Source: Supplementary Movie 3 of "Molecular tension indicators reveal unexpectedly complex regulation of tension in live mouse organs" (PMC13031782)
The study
The authors build single-fluorophore molecular tension indicators that do not rely on FRET. A circularly permuted EGFP with an elastic spider-silk linker (the tension sensor, TS) is inserted into αActinin or αCatenin, and mCherry is fused to the C-terminus. They image these indicators in cultured cells and in tissues of knock-in mice.

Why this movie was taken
It is part of using the αCatenin indicator to follow tension in living cells. An NIH3T3 mouse fibroblast expresses the indicator, in which the TS replaces the M region of αCatenin; no drug is mentioned. The single panel is a magnified view of a cell protrusion, a merge of αCatenin-TS (green, designed to dim as tension rises) and αCatenin-mCherry (red, reports the amount of indicator and should not change with tension). Greener therefore reads as lower tension and redder as higher tension. Live superresolution imaging, 1 frame per min, played at 8 frames per s; no clock is printed. Scale bar 5 µm.

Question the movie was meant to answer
What does the αCatenin indicator report in a cell protrusion, where, and how do its signal and the protrusion behave over time?

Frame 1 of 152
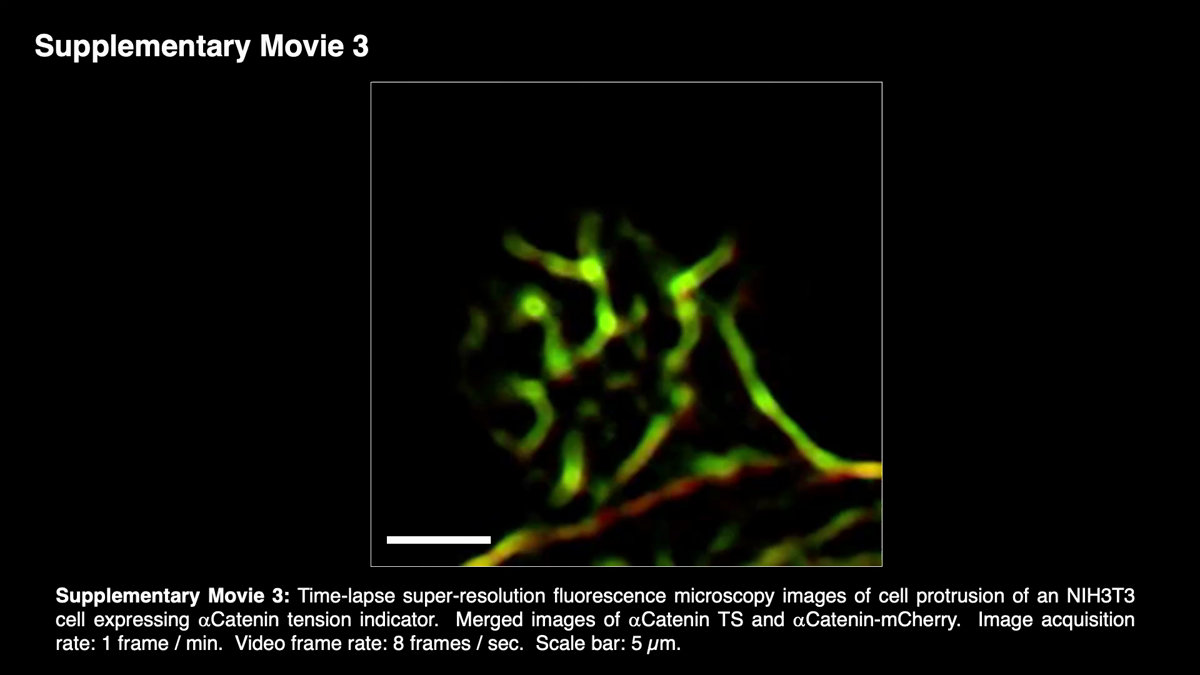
ΑCatenin normally couples cadherin-β-catenin complexes at the membrane to F-actin, and it can also bind actin away from junctions. Actomyosin pulling on a molecule anchored at both ends should stretch it. In this indicator the tension sensor (TS) replaces the M region, which in native αCatenin unfolds under load and recruits vinculin, so the probe can report force but probably lacks that reinforcement step. A low TS-to-mCherry ratio therefore suggests loaded molecules, and the movie asks where load sits in a fibroblast protrusion and whether it changes as the protrusion remodels.

At the start, the indicator decorates two kinds of structure, probably both actin-based. A long, gently bent cable runs along the base of the protrusion, resembling a contractile edge bundle. mCherry dominates its middle stretch, consistent with higher tension there, while its ends are more balanced. Beyond it, the protrusion holds short, bent and branching struts with strong TS relative to mCherry, suggesting mostly relaxed αCatenin. Bright nodes and a small ring mark local accumulations of indicator, perhaps where filaments meet or membrane folds. Thin mCherry fringes along some struts could be channel misregistration rather than load. The membrane is unlabelled, so the protrusion's true edge and any neighbouring cell contacts remain unseen; one frame cannot show whether it is advancing.

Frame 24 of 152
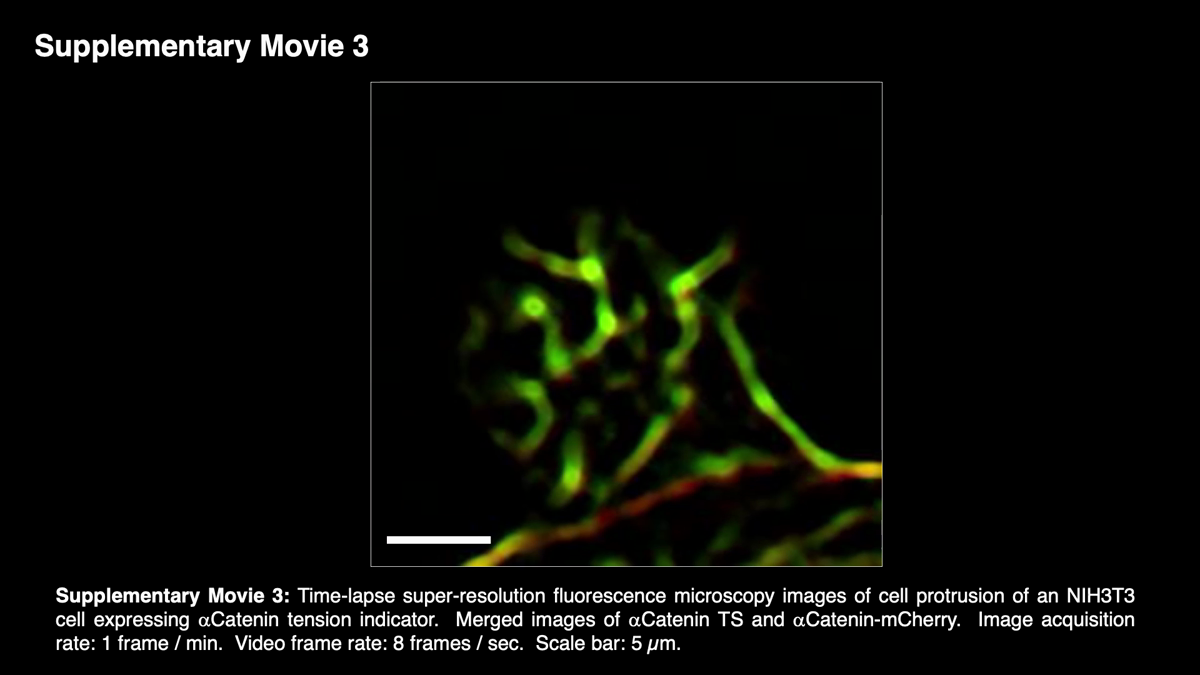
The system shows no visible change over this interval. Every strut, node and ring in the protrusion keeps its shape, and the basal cable keeps its mCherry-dominated middle, so there is no sign of advance, retraction or shifting load on αCatenin.

This sameness is probably not biological stability. In other fibroblasts, protrusive actin turns over within seconds to minutes, and even a mechanically balanced network would be expected to show small bends and intensity fluctuations between images a minute apart. Here even the faintest fragments and mCherry fringes stay the same, which suggests the movie is holding a single acquired image or repeating it. The interval therefore says nothing about how long the low-tension struts or the apparently loaded cable persist, and the ratio pattern is still effectively one time point.

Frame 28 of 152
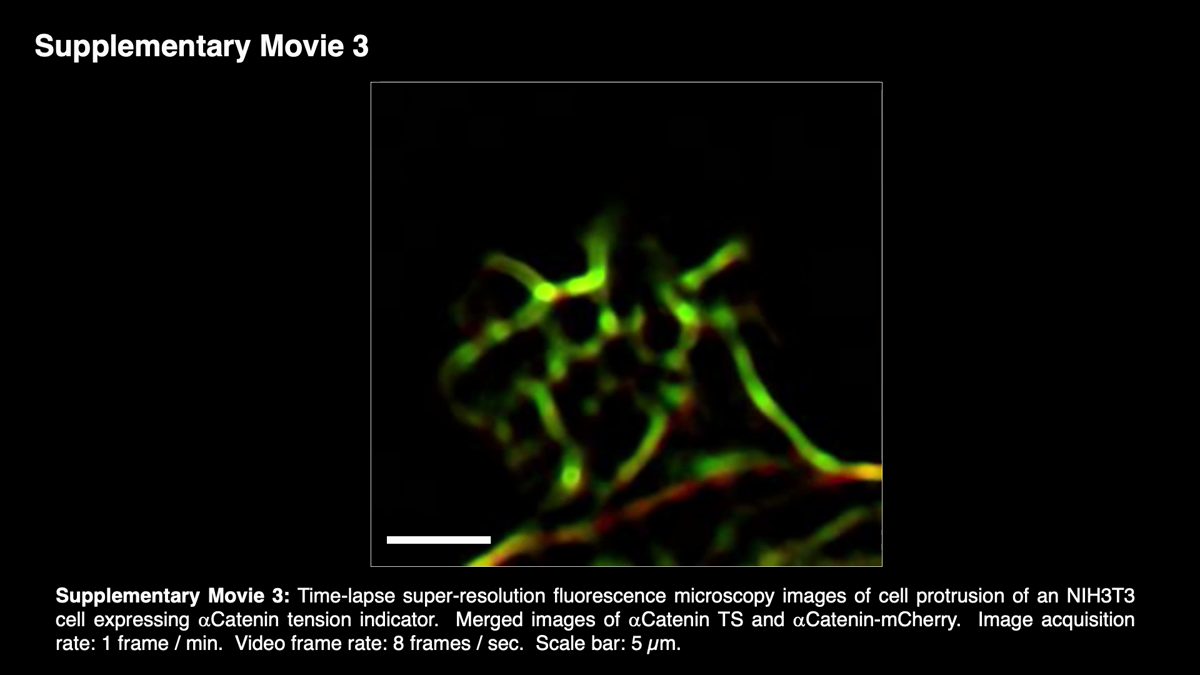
The protrusion's αCatenin-bearing network is now remodelling while the cable at its base holds still, which supports the suspicion that the earlier stillness was a held image. On the side away from the long strut, separate pieces give way to a more connected mesh. The former ring is no longer recognisable, a curved strut now runs from a bright node along the flank, and another node has appeared on the upper branch. The long strut keeps its lower path. Outward reach changes little, so this is reorganisation more than clear advance.

Actin bundles probably pivot, join and partly disassemble here, though small membrane folds moving through the focal plane could look similar. Struts and nodes stay TS-rich despite moving, so rearrangement does not visibly require high αCatenin tension. The cable's middle stays mCherry-dominated, consistent with sustained load along a stable contractile bundle. Motion between channel exposures could explain fringes on moving struts, but less readily the mCherry dominance of this nearly stationary cable.

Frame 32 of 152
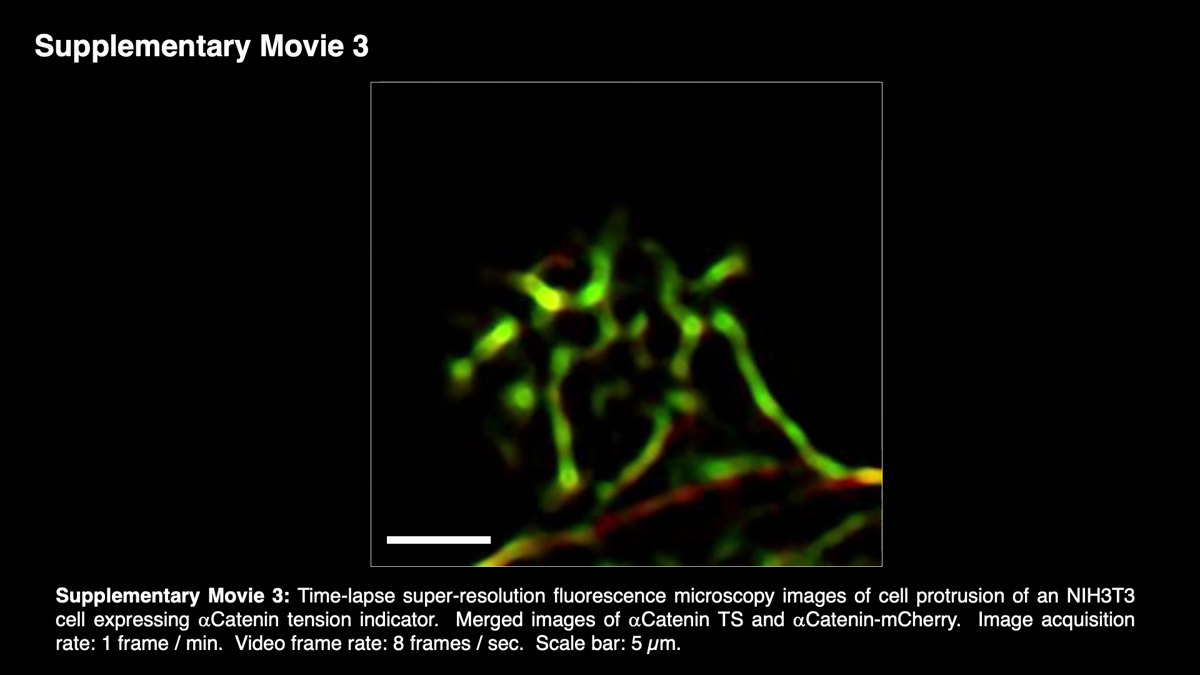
The flank network has come apart again, with the far curved strut reduced to a short rod and isolated spots. Closer to the centre, an inner strut has straightened and now runs unbroken from the mesh to its basal node. The change comes as a single jump, so it probably spans one acquisition, about a minute. Actin bundles turning over and re-joining could do this, as could thin membrane folds leaving the focal plane. The protrusion's overall reach barely changes.

The straightened strut stays TS-rich, so becoming straight and connected does not by itself put detectable load on αCatenin. The outer node now carries relatively more mCherry, and a small mCherry-dominated arc lies beside it. This might be local tension, but these parts are moving, and a strut that shifts between channel exposures would look the same. The nearly stationary cable keeps its mCherry-rich middle, which remains the best candidate for sustained tension.

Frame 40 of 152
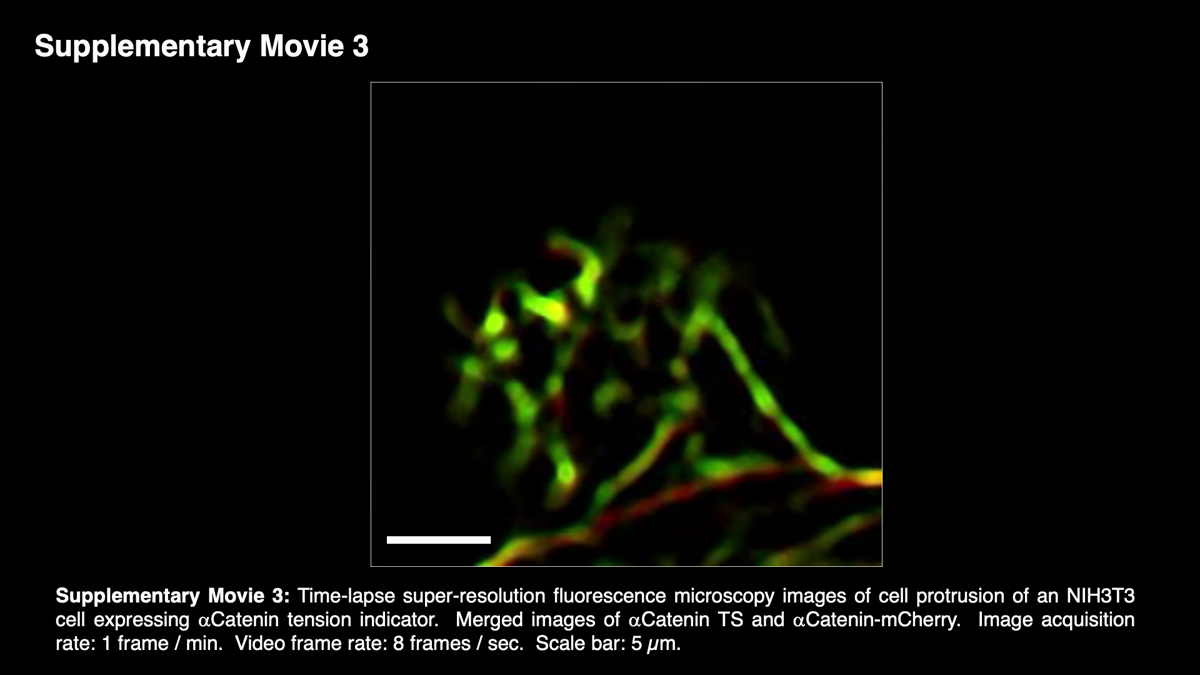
The protrusion keeps rewiring around a few persistent anchor points. In the first of two discrete steps, probably about two minutes in all, the long strut's outer end joins the neighbouring branch to form a peak that persists through the second. The inner strut that had become continuous breaks into pieces, while its basal node stays put. Flank struts and nodes keep shifting with little net advance. Actin bundles could be pivoting, joining and severing here, although thin membrane folds crossing the focal plane remain possible.

The joined long strut stays TS-rich, so this connection brings no obvious αCatenin loading. The mCherry-dominated arc beside the outer node gives way to a hooked strut with strong TS, mCherry remaining mainly at its tip. Load could have relaxed there, but movement between channel exposures is at least as likely. The cable's middle keeps its mCherry dominance while neighbouring struts turn over, which fits sustained tension better than motion.

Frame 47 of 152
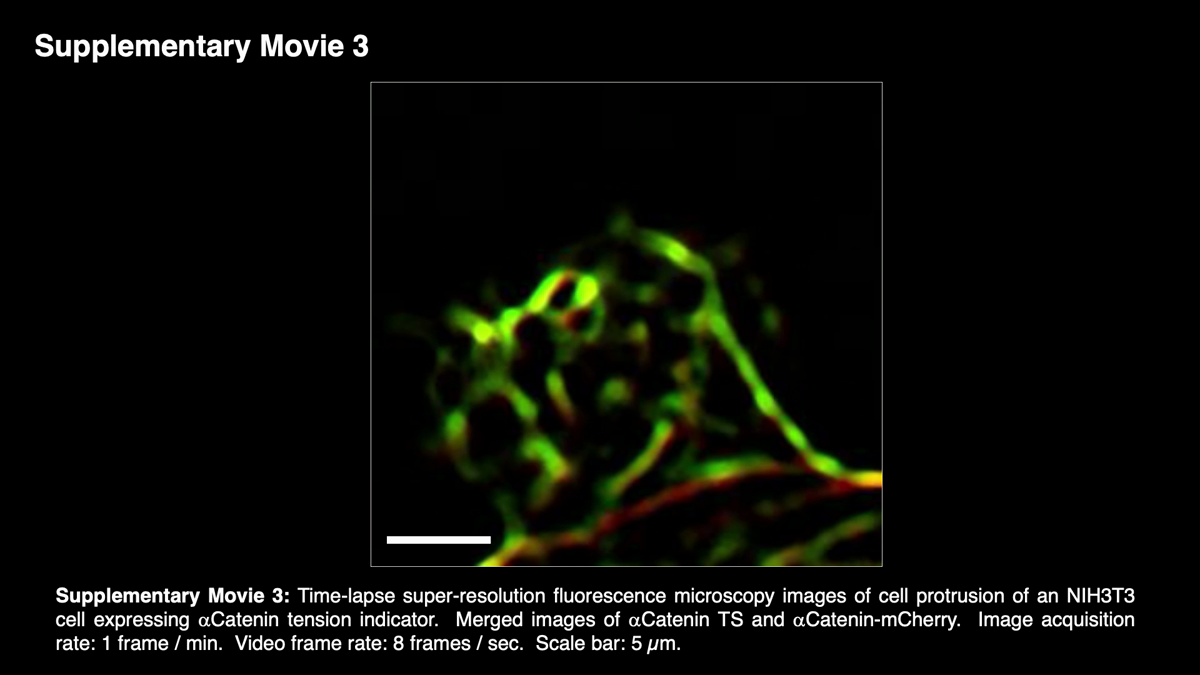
The protrusion's αCatenin-bearing struts are linking into longer paths around its outer side, while the contractile cable beneath stays put. On the flank, isolated rods and nodes first join into a strand ending in a small loop, which then tightens. Next, the long strut connects through a formerly separate rod into a continuous arc over the top, as its other branch fades to spots. A thin spur also rises from the cable and then shortens. Actin bundles may be merging along the protrusion's margin, or a membrane ruffle may be folding into focus; reach changes little.

The new arc stays TS-rich, so even a long, continuous path shows no obvious αCatenin loading. The loop's mCherry-dominated segment becomes mainly an inner-edge fringe within about a minute, which favours motion between channels over lasting tension. The inner strut's basal node, which I treated as persistent, has now reshaped into a hook, so it is not a fixed anchor.

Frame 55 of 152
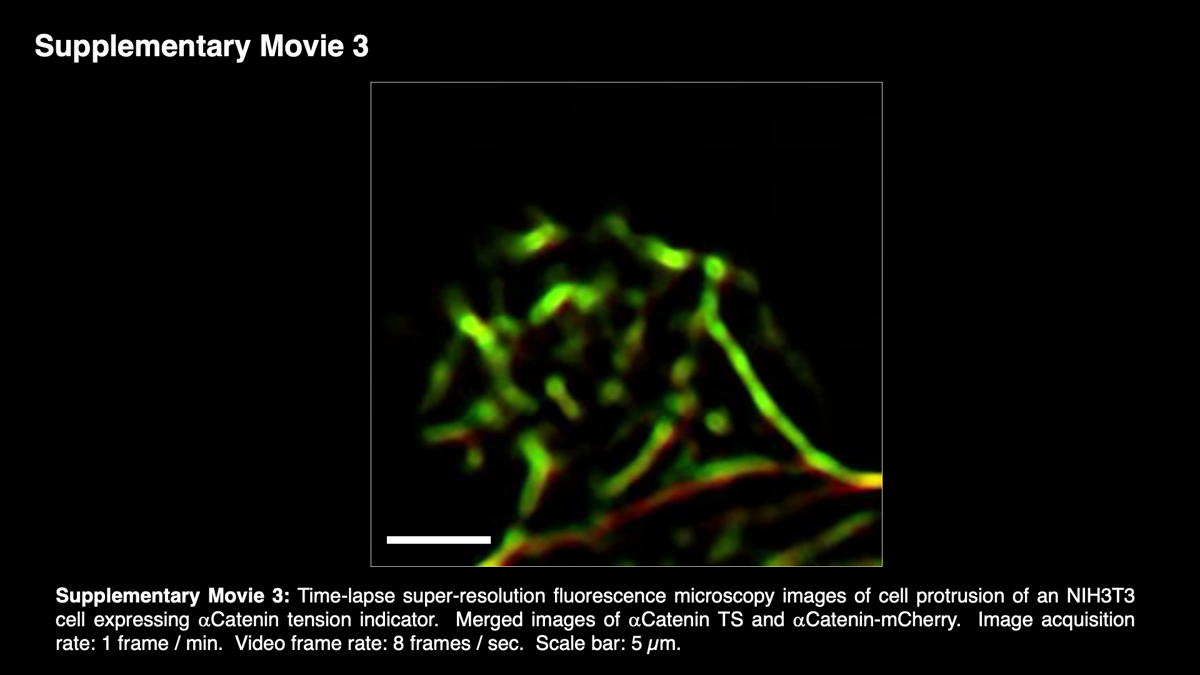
The protrusion's longer αCatenin-bearing paths break up again, so the arc over its top lasted only about a minute or two. The arc first parts at its shoulder, and a TS-rich node then forms on the long strut's free end, while the strut's lower stretch holds its course and starts to brighten in both markers, its mCherry rising by about a fifth, as if indicator were accumulating there. The flank loop opens into a short curved rod and loses its connecting strand. Meanwhile a new rod appears faintly beyond the loop, then brightens, and others reach sideways from the flank. This could be local actin assembly or a ruffle entering focus, a modest outward gain at most.

Neither breakage nor new growth visibly lowers TS relative to mCherry, as expected if these struts carried little αCatenin load. mCherry edging falls mostly on the cable-facing side of struts, so a fixed channel offset probably contributes alongside motion. Such an offset explains the cable's middle less well, because no comparable TS strand runs beside it there; sustained tension remains plausible.

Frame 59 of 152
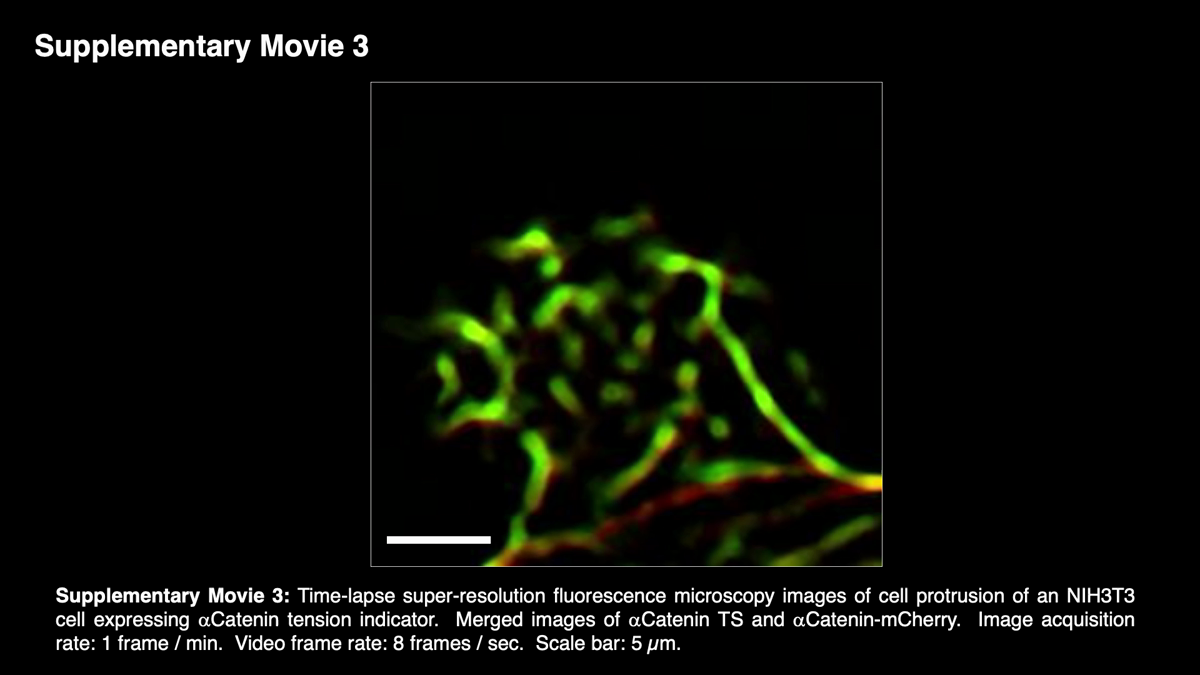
The protrusion's αCatenin-bearing struts join up again, probably within about one minute, so gaps between them are readily reversed. The long strut's terminal node, which had just separated, merges with the shoulder piece into a continuous bend, while a dimmer rod splits off that piece's far end. On the flank, rods and nodes connect into an arc that opens outward, with a short strut inside its mouth. The protrusion's reach hardly changes. Actin bundles could be rejoining here, but a ruffle or curved membrane fold would also produce connected outlines as it shifts through focus.

The strut standing on the cable's end nearly closes its gap with the cable yet stays TS-rich, so any link made there transmits no obvious load to αCatenin. The cable's middle remains mCherry-dominated, perhaps slightly more so, though within likely fluctuation. Toward the long strut, a TS-rich strand lies along the mCherry-rich line, so channel offset could account for that stretch, but less easily for the middle.

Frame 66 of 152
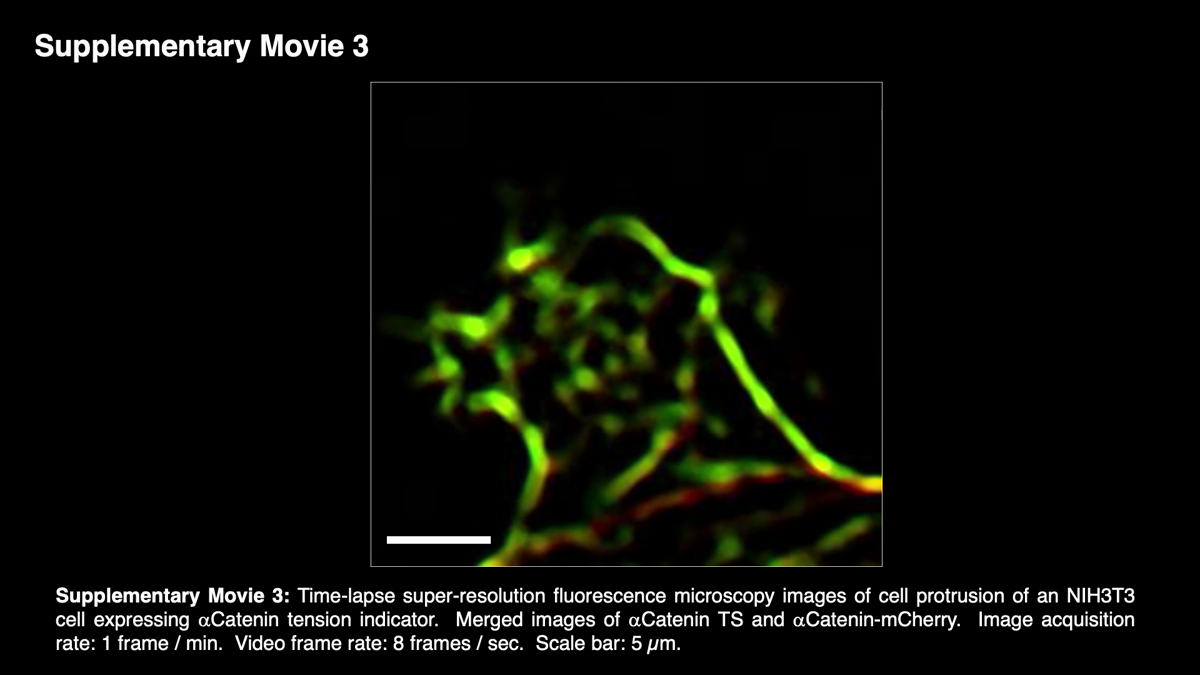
The protrusion's αCatenin-bearing struts reconnect along its two sides, over two steps of probably about a minute each. The long strut's bend first joins the separate rod over the top, then smooths into an arch tapering toward the outer node. An arch formed and broke along a similar path earlier, so this may be a preferred route, such as the protrusion's margin or a recurring ruffle. The long strut itself brightens in both markers, its mCherry by about a quarter without widening, so it is probably gathering indicator as its bundle becomes denser. On the flank, the arc's lower piece fuses with the strut standing on the cable's end as its link to the upper node weakens. Between the sides, rods give way to a finer mesh, and faint spikes extend past the outer node, perhaps filopodia-like bundles, with little overall advance.

The arch and flank path remain TS-rich, so linking to the cable again brings no obvious αCatenin load. mCherry stands out where another inner strut, the oblique one just above the cable's middle, meets the mesh, but channel offset or motion could explain this. The cable's middle stays mCherry-dominated and nearly still, still favouring sustained tension there.

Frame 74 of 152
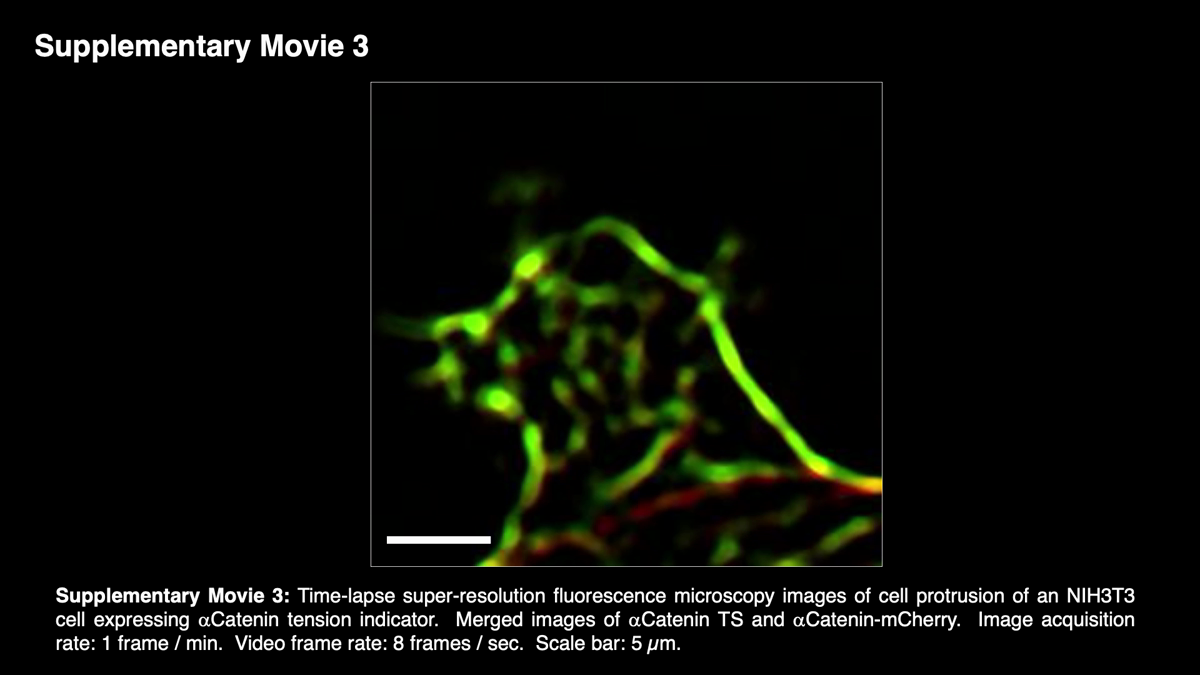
The protrusion's αCatenin-bearing struts close into a nearly continuous outline, over two steps of probably a minute each. A thin strand first links the outer node to the flank node below it, then thickens, while the arch's tapering end faintly reaches the outer node. The arch has now outlasted its earlier version, supporting a preferred path such as the margin. Lower on the flank, the recently fused path parts again and its upper end rounds into a TS-rich node. Inside, short rods and open loops keep rearranging, as expected of actin turnover or shifting membrane folds.

About 3.5 µm beyond the outer node, a faint, detached TS-rich patch appears and reaches roughly 1 µm². It could be the first sign of a ruffle or thin sheet extending past the labelled outline, or a fold entering focus.

The outline stays TS-rich, so a more complete path still shows no obvious αCatenin load. The cable's middle becomes more mCherry-dominated, mainly because its TS falls close to background, perhaps through rising tension, though fluctuation is possible with so little TS signal. mCherry also persists where the nearly stationary oblique inner strut meets the mesh, making my motion explanation less likely; fixed channel offset or local tension fits better.

